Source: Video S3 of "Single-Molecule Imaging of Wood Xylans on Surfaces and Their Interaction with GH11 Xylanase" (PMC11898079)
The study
The authors use high-speed atomic force microscopy (HS-AFM) in liquid to image xylan from birchwood and beechwood on mica and on aminosilane-treated mica, and test how a GH11 endoxylanase acts on it.

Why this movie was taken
It looks at the enzyme alone, with no xylan present. The enzyme is the endo-1,4-β-xylanase of Neocallimastix patriciarum (25.8 kDa), purified; there are no cells. A clean, negatively charged mica surface was imaged in tapping mode while dilute enzyme (about 12 nM final) was added to 100 mM sodium phosphate buffer, pH 6; whether the addition falls before or within the clip is not stated. Single panel, 50 × 50 nm, axes in nm. There is no fluorescence: colour is height, from black (0) to white (just over 4 nm), as on the bar at right. The image is built up line by line by a scanning tip. The printed clock runs from 0 to 147.2 s; many file frames are repeats.

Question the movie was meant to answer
How does the xylanase behave on bare mica over time, and what size and form do the enzyme particles have?

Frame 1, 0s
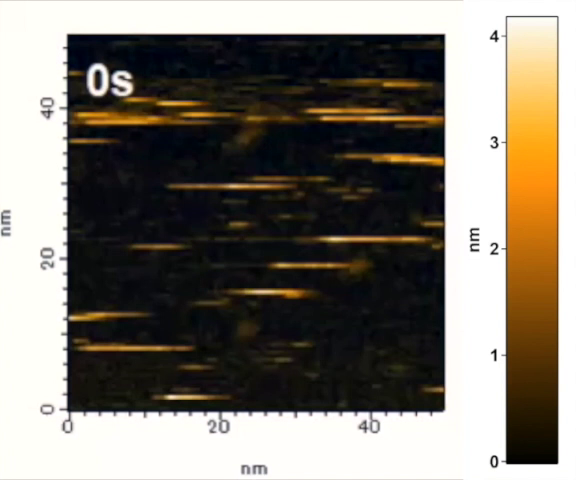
The system is a single purified protein meeting a bare mineral surface. The GH11 xylanase of the rumen fungus *Neocallimastix patriciarum* normally cuts the β-1,4-linked xylose backbone of xylan. Known GH11 catalytic domains are compact β-jelly rolls, a few nanometres across, with a cleft that grips the chain and two glutamates that hydrolyse it. Here there is no xylan to grip, so the movie probes only how the enzyme sticks to, moves on and leaves negatively charged mica, a control for recognising it later on xylan. Its hold is probably weak and largely electrostatic, partly screened by 100 mM phosphate.

At clock 0, molecules are probably already visiting the surface but not settling. Most signals are streaks one or two scan lines thick and often 10–20 nm long, as expected if a particle moves or detaches before the next line, or is pushed by the tip. Many peak at about 2–4 nm, plausible for single 25.8 kDa globular enzymes, though streak length says nothing about their size. Three faint patches, roughly 1 nm high, span several lines and so stayed longer; they could be bound enzyme or other adsorbed material. Streaks alone cannot exclude contaminants or feedback noise, and most of the mica is bare.

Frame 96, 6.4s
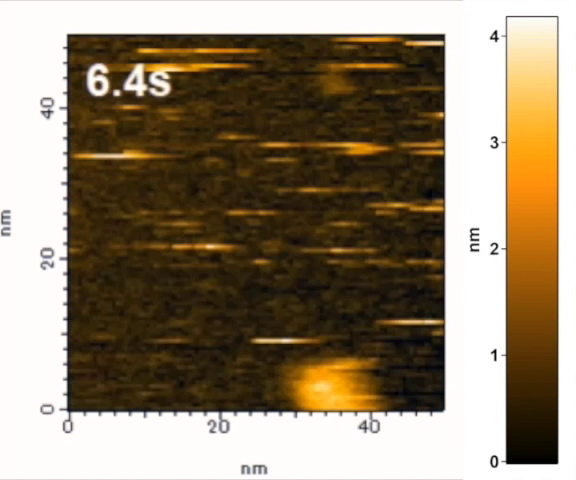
Enzyme particles now hold the mica long enough to be imaged whole, but they still slide or hop. From about 1 s, compact forms appear at places roughly 20 nm apart in successive views, and one frame catches only two offset fragments, as expected if molecules shift between scan lines. From 1.8 s one rounded globule, roughly 10 nm wide and 3 nm high, can be followed. It moves about 10 nm between 2 and 2.4 s, then in steps of 2–7 nm until 4 s, then mostly by 1–3 nm per view, leaving it cut by the image edge at 6.4 s. The steps shorten as if it had found a stickier site, although exchange of molecules could explain the longer jumps.

The height fits one 25.8 kDa enzyme; the tip's finite width probably inflates its breadth, though a small oligomer remains possible. Opposite, molecules visit one faint patch repeatedly: 2–3 nm bodies come and go there at 1.8, 3.6 and 4.2 s, and by 5 s only the low patch is left. That region stays nearly fixed after 4.2 s while the globule moves, arguing against simple stage drift.

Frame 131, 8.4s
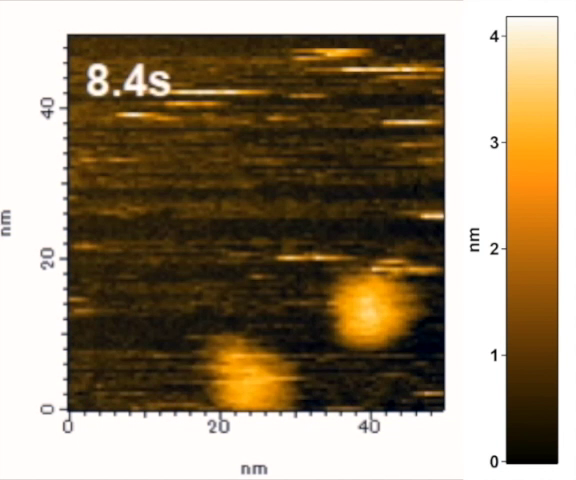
Two enzyme particles now sit on the mica as separate, rounded globules, and for the last 0.4 s both stay within about 1–2 nm of their places. The first globule slips almost out of view at 6.8 s and is back by 7.2 s, about 5 nm to the side, with its height little changed. At 7.4 s the rim of a second peeks in at the edge, and by 8 s both lie further into view, so the second was probably already adsorbed just outside the field.

Both shift the same way by roughly 7–10 nm, keeping a similar sideways spacing, and the faint patches opposite move outward and disappear. That points to a shared shift of the scan area, so my earlier argument against drift holds only for the first seconds. Exchange with newly landed molecules remains possible.

Each is about 10 nm wide and 3–3.5 nm high, suggesting the same species, probably monomers broadened by the tip. The lower one's ragged outline hints at wobble under the tip, while the surrounding streaks suggest other molecules still fail to settle.

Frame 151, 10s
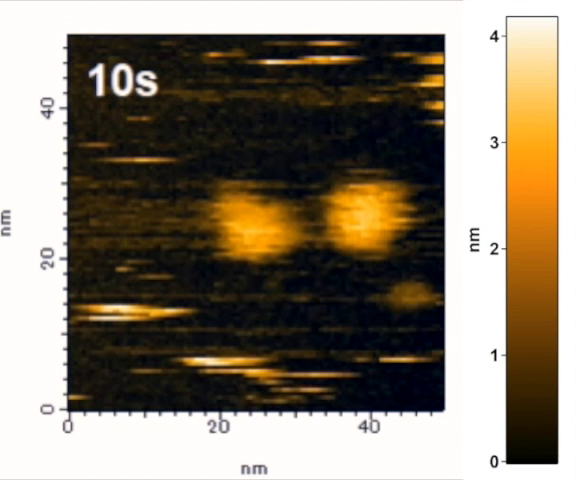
One enzyme now moves while its neighbour stays put, the clearest evidence so far that the xylanase is mobile on bare mica. Between 8.8 and 9.6 s the smoother globule shifts about 6 nm toward the level of its ragged neighbour, then about 6 nm sideways toward it, bringing their centres from roughly 19 to 13–14 nm apart. It then changes by only 1–2 nm relative to its neighbour.

The ragged globule and a faint patch about 1 nm high keep their spacing, so drift cannot explain this approach. The whole group's jumps of about 11 nm by 8.8 s and 8–9 nm at 10 s do look like field shifts.

The mobile enzyme probably trades weak contacts with the mica without fully detaching, although the tip may push it. A gap remains and both stay about 3 nm high, so nothing shows binding or dimer formation. The other globule's slanted outline becomes rounder at 10 s, perhaps by turning or wobbling. The low patch is too shallow for an upright, intact enzyme; it may be flattened protein or other material.

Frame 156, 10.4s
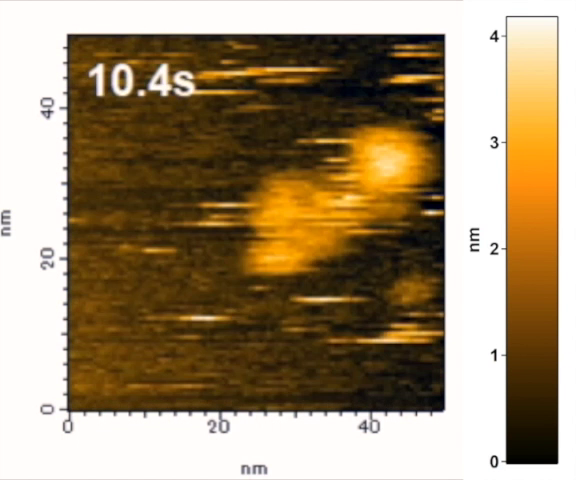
Both enzyme particles loosen within 0.4 s, without field drift this time: the faint low patch stays within about 1 nm of its place. The globule nearer that patch shifts roughly 7–8 nm away from it and reappears compact and round. Between its old and new neighbourhood lie broken 2–3 nm segments, as expected if it was caught partway before settling again, although a different molecule may have landed there.

Its neighbour gives way to an irregular form about 14 nm across, with a side arm reaching toward the first particle. The form is no taller than before, about 2.5–3 nm, so stacking is unlikely. One enzyme shifting during the scan could be recorded in several pieces, or a third molecule could have landed beside it. The broken bridge does not establish an oligomer. The round particle looks slightly taller, near 3.7 nm, but the mica baseline also rose unevenly, so this need not mean reorientation or growth.

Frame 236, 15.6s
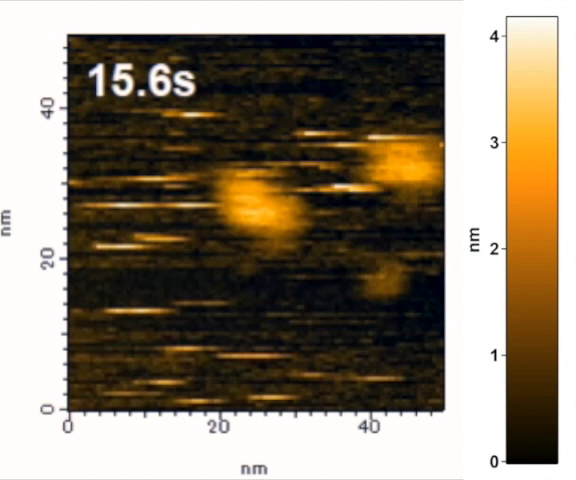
The crowded enzyme group resolves into separate molecules, and two of them find sites that hold for seconds. At 11.2 s it is two elongated forms, at 11.4–11.6 s three touching lobes, and by 12.2 s three distinct particles near the faint patch. This favours a third molecule over a stable oligomer in the irregular form at 10.4 s.

The middle particle is the smallest and lowest, at roughly 2.5 nm, and the least firmly held. At 12.8 s it has slid toward the patch, at 13 s a particle 3.5–4 nm high with a flat cut edge sits over or beside the patch, and by 13.2 s it is gone and the patch remains. One molecule probably hopped there and left mid-scan, although a fresh landing would look alike.

From 12.2 s one globule keeps its distance from the patch within 1–2 nm, while the other shifts only a few nanometres. Residence therefore varies widely, probably with orientation or local mica charge. The steadier globule gains a brief side spur at 14.8 s, then looks lower and slanted at 15.6 s. It may have tilted, but the baseline also fell, so unfolding cannot be inferred.

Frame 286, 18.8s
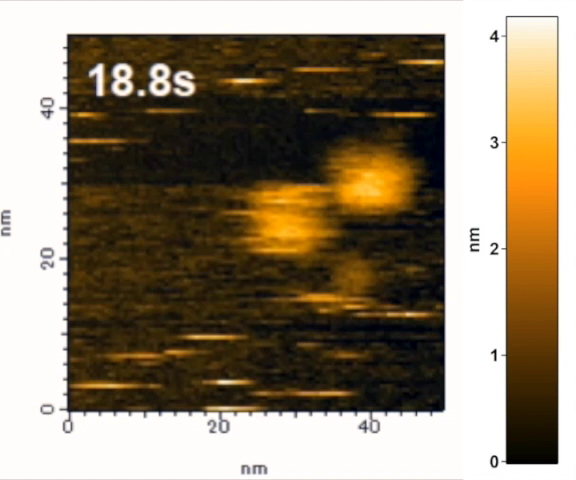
The globule that had been the steadier one now becomes the mover, so its residence on the mica was only temporary; its slanted form at 15.6 s may have been an early sign of loosening. Relative to the faint patch, it jumps about 10 nm to sit almost beside its neighbour at 16.2 s, returns near its old place at 16.8 s, then moves toward the patch, probably over it, by 17.8 s. By 18.4 s it has backed off and the patch is visible again. The neighbour stays within a few nanometres of its site.

If this is one molecule, 10 nm in about half a second is roughly a million times slower than a free protein this size would diffuse, so it probably slides or hops between weak contacts, perhaps nudged by the tip. Exchange remains possible. Both close encounters separate again, giving no sign of stable dimerisation. Both globules look taller at 18.4 s, then drop back together, more likely an imaging change than simultaneous growth.

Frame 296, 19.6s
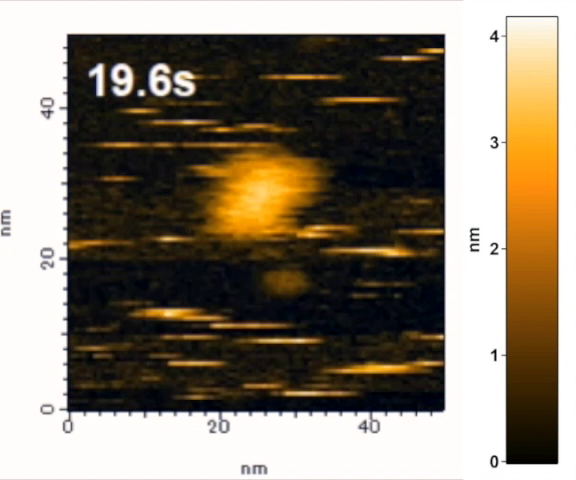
The two enzyme molecules now make their closest contact so far. By 19.2 s no separate globule is left where the mover had been, and its neighbour has swollen to a body about 11 nm across whose volume roughly equals the two globules of 18.8 s together. The mover therefore probably joined its neighbour during this step. At 19.4 s the joined body shows two lobes, their centres only about 6 nm apart. The ragged particle 3–4 nm high that lies well away from it at 19.2 s, beside the faint patch, is then more likely a third molecule passing through, because it is gone by 19.4 s without the pair having grown much.

At 19.6 s the lobes blend into one oval about 14 nm long, holding its distance from the patch within 1–2 nm. Its height stays near 3–3.5 nm, so two monomers lying side by side fit better than stacking. Tip broadening could merge neighbours that merely touch, so contact is shown but not a proven dimer. The patch's roughly 10 nm displacement since 18.8 s is mostly a field shift.

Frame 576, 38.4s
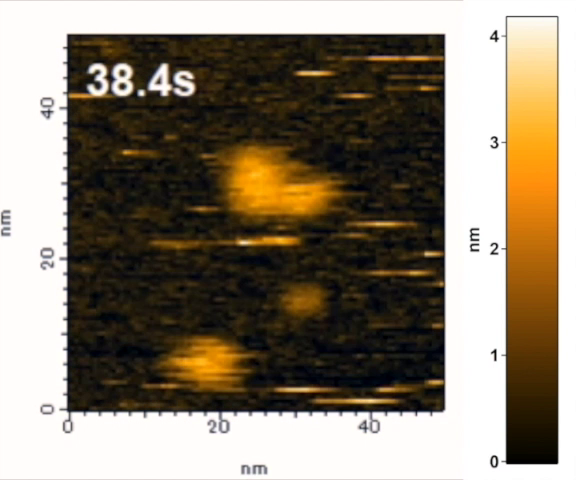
The two neighbouring enzymes behave as one cluster for this whole interval, about 19 s: no view shows them apart. The cluster stays 10–17 nm from the faint patch, moving several nanometres relative to it, and keeps changing outline: oval at 22.8 s, briefly notched at 24 s, nearly round and about 12 nm across at 29 s, then mostly broad or bent after about 32 s. By 38.4 s a notch separates two lobes about 7 nm apart.

That reappearance favours two molecules rocking or rearranging around weak contacts, rather than a fused particle. The peak nears 4 nm at 22.8–29 s, then falls to about 3 nm, and the footprint shrinks from roughly 105 to 75–80 square nanometres. Repacking or replacement of a member is possible, but so is a change in imaging.

Other molecules land repeatedly without staying. Globules 3–4 nm high appear at 20–20.2, 24.2, 28.2–28.4, 33 and 37.8 s, each lasting only one or two successive views, and another, about 10 nm wide and 2.5–3 nm high, lies beyond the patch at 38.4 s. Pairing, or the site, seems to hold better than the mica does elsewhere. The patch itself persists, firmly bound but unidentified.

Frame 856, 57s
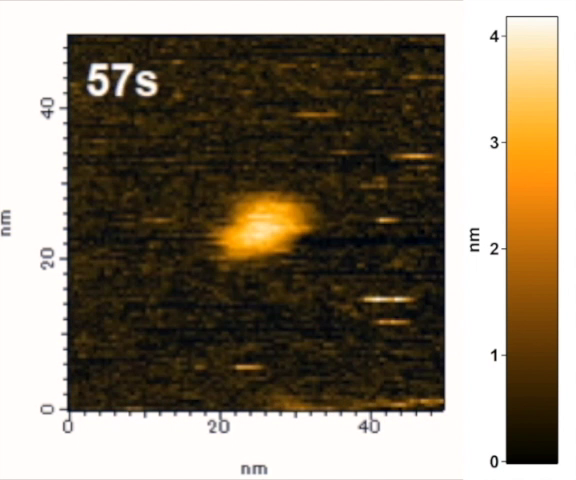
The enzyme cluster comes apart in plain view, and its members later join again. Between 40.2 and 40.8 s one lobe pulls away and settles as a separate globule 11–13 nm from the rest. The volumes of the two pieces at 40.8 s add up to about that of the cluster just before, the clearest evidence so far that it held at least two molecules. By 41 s a similar small globule, about 7 nm wide, lies beside the faint patch, while a brighter visitor sits apart and is gone by 41.2 s. The small globule and the larger one, about 9 nm wide, then hold within about 1 nm until 44.4 s.

From 45.2 to 46.4 s the larger particle moves away in steps, to nearly 40 nm from the patch, which barely moves, so this is real travel rather than drift; the small one is last seen near 45.6 s. A small globule then shares the view with the larger at 48–49.2 s, and at 49.6–50 s they become one two-lobed body. The pair parts by about 14 nm at 54 s and touches again at 54.4 s, and another small visitor joins and leaves at 56–56.4 s. An oval 3.5–4 nm high remains at 57 s. Pairing is therefore repeated and reversible, although exchange between views cannot be excluded. The streaks have thinned somewhat, perhaps reflecting fewer transient visitors.

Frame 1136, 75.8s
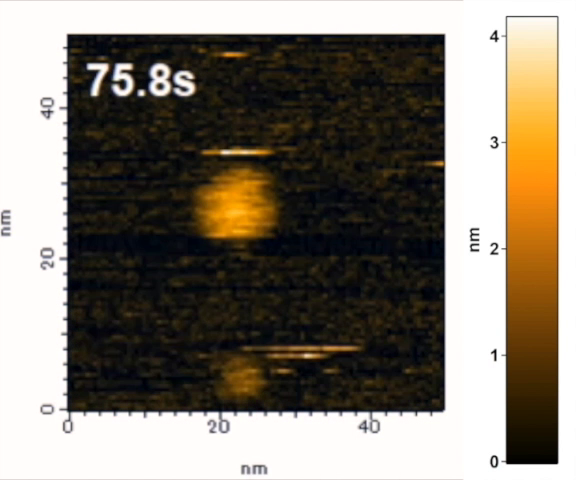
The xylanase has now found its longest hold so far: from 60.2 to 75.8 s one particle stays about 22–24 nm from the faint low patch, within roughly 2 nm. It is present in every view, so a favourable site on the mica probably anchors at least one molecule, though rapid exchange remains possible.

The hold follows a separation. The oval of 57 s becomes two globules 9–12 nm apart at 57.6–58 s; the smaller breaks into fragments and is gone by 59.4 s, while the larger stays.

The anchored particle is about 10 nm wide and near 3.5–4 nm high for most of this time. Small lobes dock on it briefly, at 62.4 s, at 72.6 s some 6 nm out on the side away from the patch, and at 74.4–74.6 s, and by 75.8 s only the anchored globule remains, narrower and nearer 3 nm. Because the particle looks much the same before and after the 72.6 s lobe, visitors that dock and leave fit better than a tight pair shedding a member.

Edge-cut particles about 3 nm high appear near the patch at 66.4 and 69.4 s, then vanish. Streaks vary from view to view but stay fewer, on average, than in the first minute.

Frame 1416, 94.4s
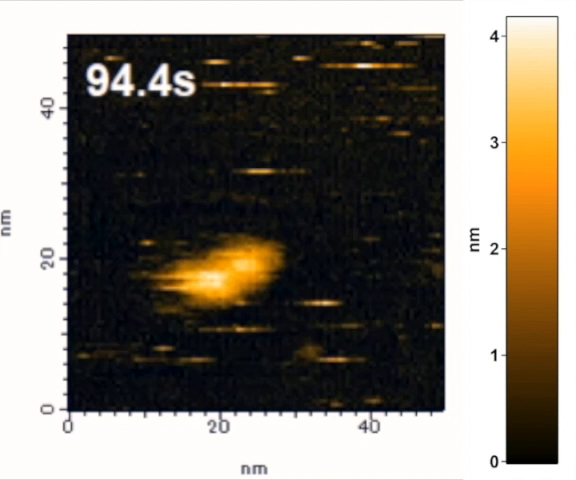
The xylanase's longest hold ends, so that mica site was favourable but not permanent. The particle keeps its place until 77.6 s, about 17 s in all. At 77.8 s it breaks into two offset pieces, and from 78.2 s it sits several nanometres to one side, shuffling and changing outline. At 83.2 s two small lobes lie about 9 nm apart, each much smaller than the earlier particle. Then a small particle appears in places 10–18 nm apart at 84–84.6 s, only a slice is caught at 85 s, and by 85.4 s it is gone. The anchored form probably came apart and its members left. A small globule 6–7 nm wide next holds elsewhere for just over a second (85.8–87 s).

The faint patch is unchanged until 87.4 s and then leaves the view. The scan area is moving at this stage: by 89.6 s a different, fainter spot and a globule both shift about 12 nm the same way. The still smaller spot seen from 91.8 s is therefore not evidence that the patch wore away.

A large particle, cut by the image edge at first, comes fully into view at 91.2–91.4 s and stays. At 93.6 s a lobe lies separate from it, 18 nm off, and by 93.8 s the body is single and larger again; the volumes roughly add up. By 94.4 s a two-lobed form about 17 nm long, with peaks 5–6 nm apart, probably reflects a loose association of at least two molecules.

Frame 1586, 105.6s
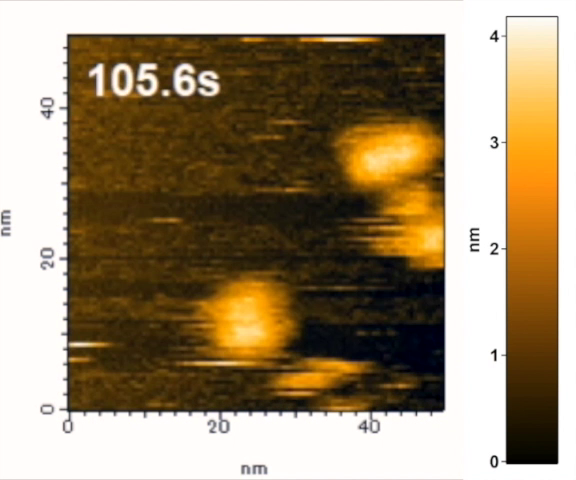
Xylanases keep visiting the mica around one particle that holds throughout. Broad, ragged bodies crowd in from the image edge at 99–99.2 s and are gone by 99.4–99.8 s, a globule lies beside the particle at 104.2 s, and at 105.6 s two bodies lasting many scan lines lie where only thin streaks lay at 105.4 s: an oval about 13 nm long, and a ragged, edge-cut form just beyond it. The established particle moves only about 1 nm meanwhile, so a field shift did not carry them in; they probably landed from solution or slid in. The oval could be a loose pair or one moving molecule. Slanted fragments beside the established particle suggest another visitor still failing to settle.

That particle tightens from two lobes to a compact form about 12 nm wide, staying roughly 15–20 nm from the faint spot while the spot is in view. A second lobe smears out on one side at 100.6 s and is gone by 100.8 s, so its members probably rearrange, or a visitor docked briefly. Its volume changes little overall, which favours closer packing over loss of a molecule. Its dip to about 2.5 nm at 101.8 s reverses by 102.2 s, so it is not lasting flattening. Heights at 105.6 s are inflated by an uneven baseline.

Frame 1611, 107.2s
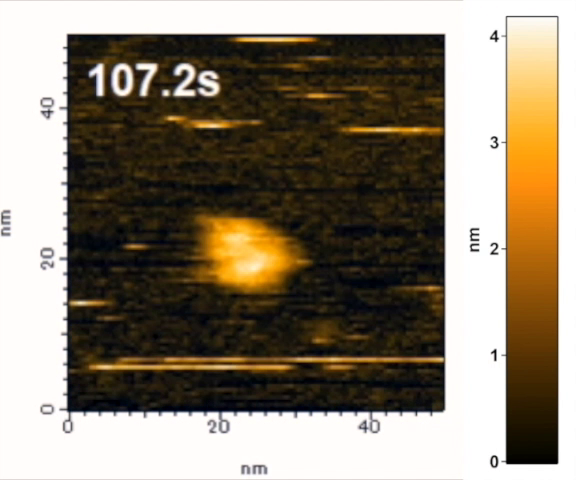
The crowd of xylanases disperses almost at once: the oval and the ragged body are both gone by 105.8 s, leaving mostly one-line streaks, while the established particle barely moves. This was a brief visit rather than capture. The tip crossed those bodies over many lines, so they probably held for at least tens of milliseconds, but not firmly enough to last.

The established particle holds on while its long axis appears to turn, from upright at 105.8 s to slanted at 106.2 s to a broad oval about 14 nm long at 106.6 s, and upright and elongated again at 107 s. By 107.2 s it is wedge-shaped, with two peaks about 4 nm apart. Its height stays near 3–3.5 nm, so two molecules rocking side by side fit better than stacking, though one molecule shifting mid-scan could look similar.

Its 12–13 nm jump by 107.2 s is probably a field shift, because the faint spot comes into view about 15 nm away, within its earlier spacing.

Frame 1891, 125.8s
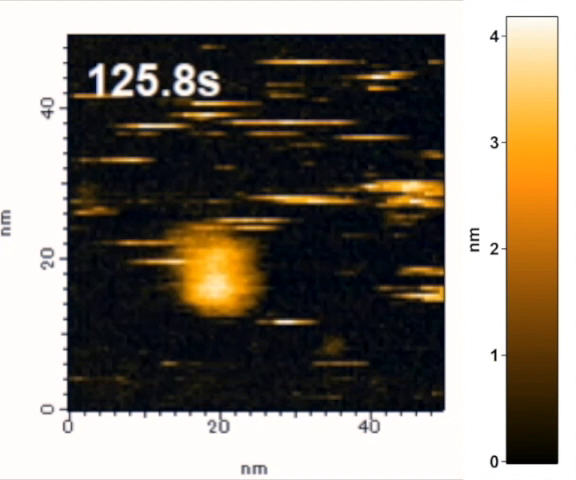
The xylanase cluster keeps a loose hold on the mica: it shuffles locally but never leaves. From 107.2 to 125.8 s it stays about 11–19 nm from the faint spot, shifting several nanometres, mostly sideways, between views. In sight without a break since about 91 s, it has outlasted every earlier particle, though it is less firmly fixed than the one that held its site from 60.2 to 77.6 s, and molecules may have been exchanged unseen.

Its outline keeps changing: a side lobe stretches it to about 18 nm at 109.4–109.6 s, then it is upright with two peaks about 4 nm apart at 110.4 and 113.6 s, broad at 116.8 s, one near-4 nm peak at 119.8 s, ragged and near 3 nm at 123 s, then upright again. At 117.4–117.6 s it swells to 16–17 nm long with about half as much volume again, and is back to its usual size by 117.8 s, as expected if a visitor docked for a few tenths of a second. The recurring lobes fit molecules rocking side by side, perhaps steadied by shared contacts, but wobble under the tip may contribute.

Elsewhere, visitors fail to settle. A ragged 2.5–3 nm body at 113.6 s is gone within about half a second, and broken fragments and abundant streaks return at 125.8 s, suggesting brief encounters continue.

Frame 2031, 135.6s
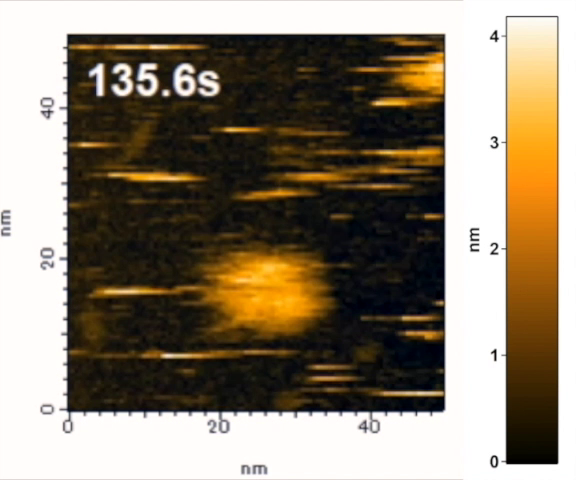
The xylanase cluster keeps its hold on the mica but makes a real hop at the end. From 127.4 to 134 s it stays about 20–22 nm from the faint spot whenever the spot is clear. By 135.6 s it has moved some 7 nm closer while the spot shifts only about 1 nm, so drift cannot explain the move. The cluster probably slid or hopped between weak contacts, or was nudged by the tip.

Its outline flattens sideways at 127.4 s, with a broken tail that could be a passing or departing molecule, rounds at 129 s, slants at 130.6 s, then tightens to about 12 nm across. At 135.6 s it is broad and ragged, about 15 nm wide but only 3–3.5 nm high, again favouring molecules side by side over stacking, though motion during the scan also smears outlines.

Visitors reach the same stretch of the image edge repeatedly. Bodies there recur in almost every view from 128.2 to 129.8 s, so that region is occupied for well over a second, and are gone by 130.2 s. Others lie along the edge at 132.2–133 s and at 134.8–135.2 s, spread over up to 20 nm, with a remnant at 135.6 s. A favourable area just outside the field may keep catching enzyme, though which molecules return cannot be told.

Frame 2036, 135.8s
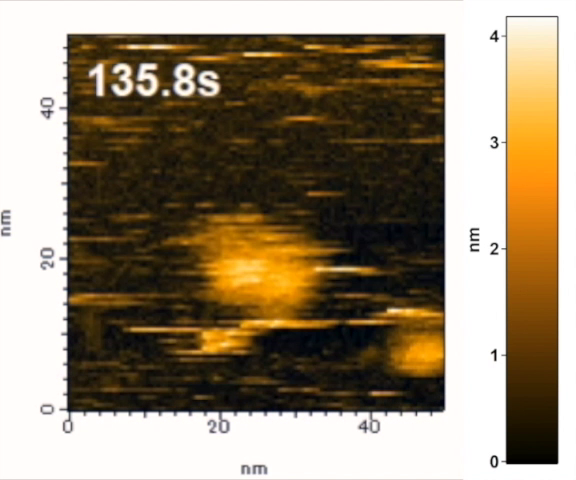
The bare mica gains and loses xylanase within a single 0.2 s step, while the established cluster stays on. A smooth, edge-cut globule about 3 nm high now sits some 7 nm beyond the faint spot, where only streaks lay before, and the visitor at the opposite end of that edge has gone. The spot moves only about 1 nm, so a field shift did not bring the globule in. It probably landed from solution or slid in; a roughly 37 nm hop by the departed visitor is possible but untraceable.

The cluster moves about 2–3 nm back from the spot, partly undoing its last hop, as expected for loose rocking or sliding. It becomes more ragged and slanted, with one side peaking near 3.5–4 nm. A broken 2.5–3 nm fragment also appears just beyond it, probably a molecule passing or hopping mid-scan. It could have been shed by the cluster, but the cluster has not visibly shrunk, so a separate visitor fits at least as well.

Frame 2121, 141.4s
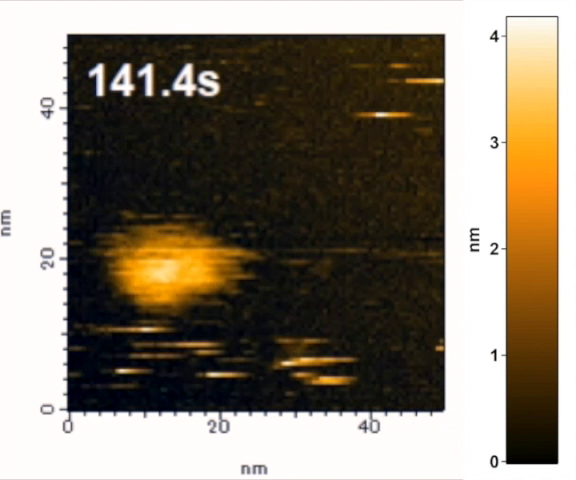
The xylanase cluster shrinks, gains a lobe and closes up again, showing once more that it can hold at least two molecules. By 137.6 s it is one compact globule, about 12 nm wide and 3 nm high; by 138 s it is two-lobed, and at 138.8 s a smaller lobe sits some 8 nm away, on the side toward the faint spot. The main lobe is about as large as the earlier globule, so a visitor docking fits somewhat better than a pair opening.

The lobes draw to about 6 nm apart at 139.6 s. At 139.8–140 s another ragged body touches the smaller lobe and is gone by 140.4 s, when the two lobes have blended into one broad oval, 15–17 nm long. Two separated lobes seen in successive views are hard to explain by one molecule smearing mid-scan, but the contact looks loose rather than a fixed dimer.

The globule beyond the spot is gone by 136.6 s; edge-cut visitors come and go from 136.8 to 139.6 s without staying. The cluster's final displacement is probably mostly a field shift, because a faint patch that may be the spot lies about 20 nm from it at 141.4 s.

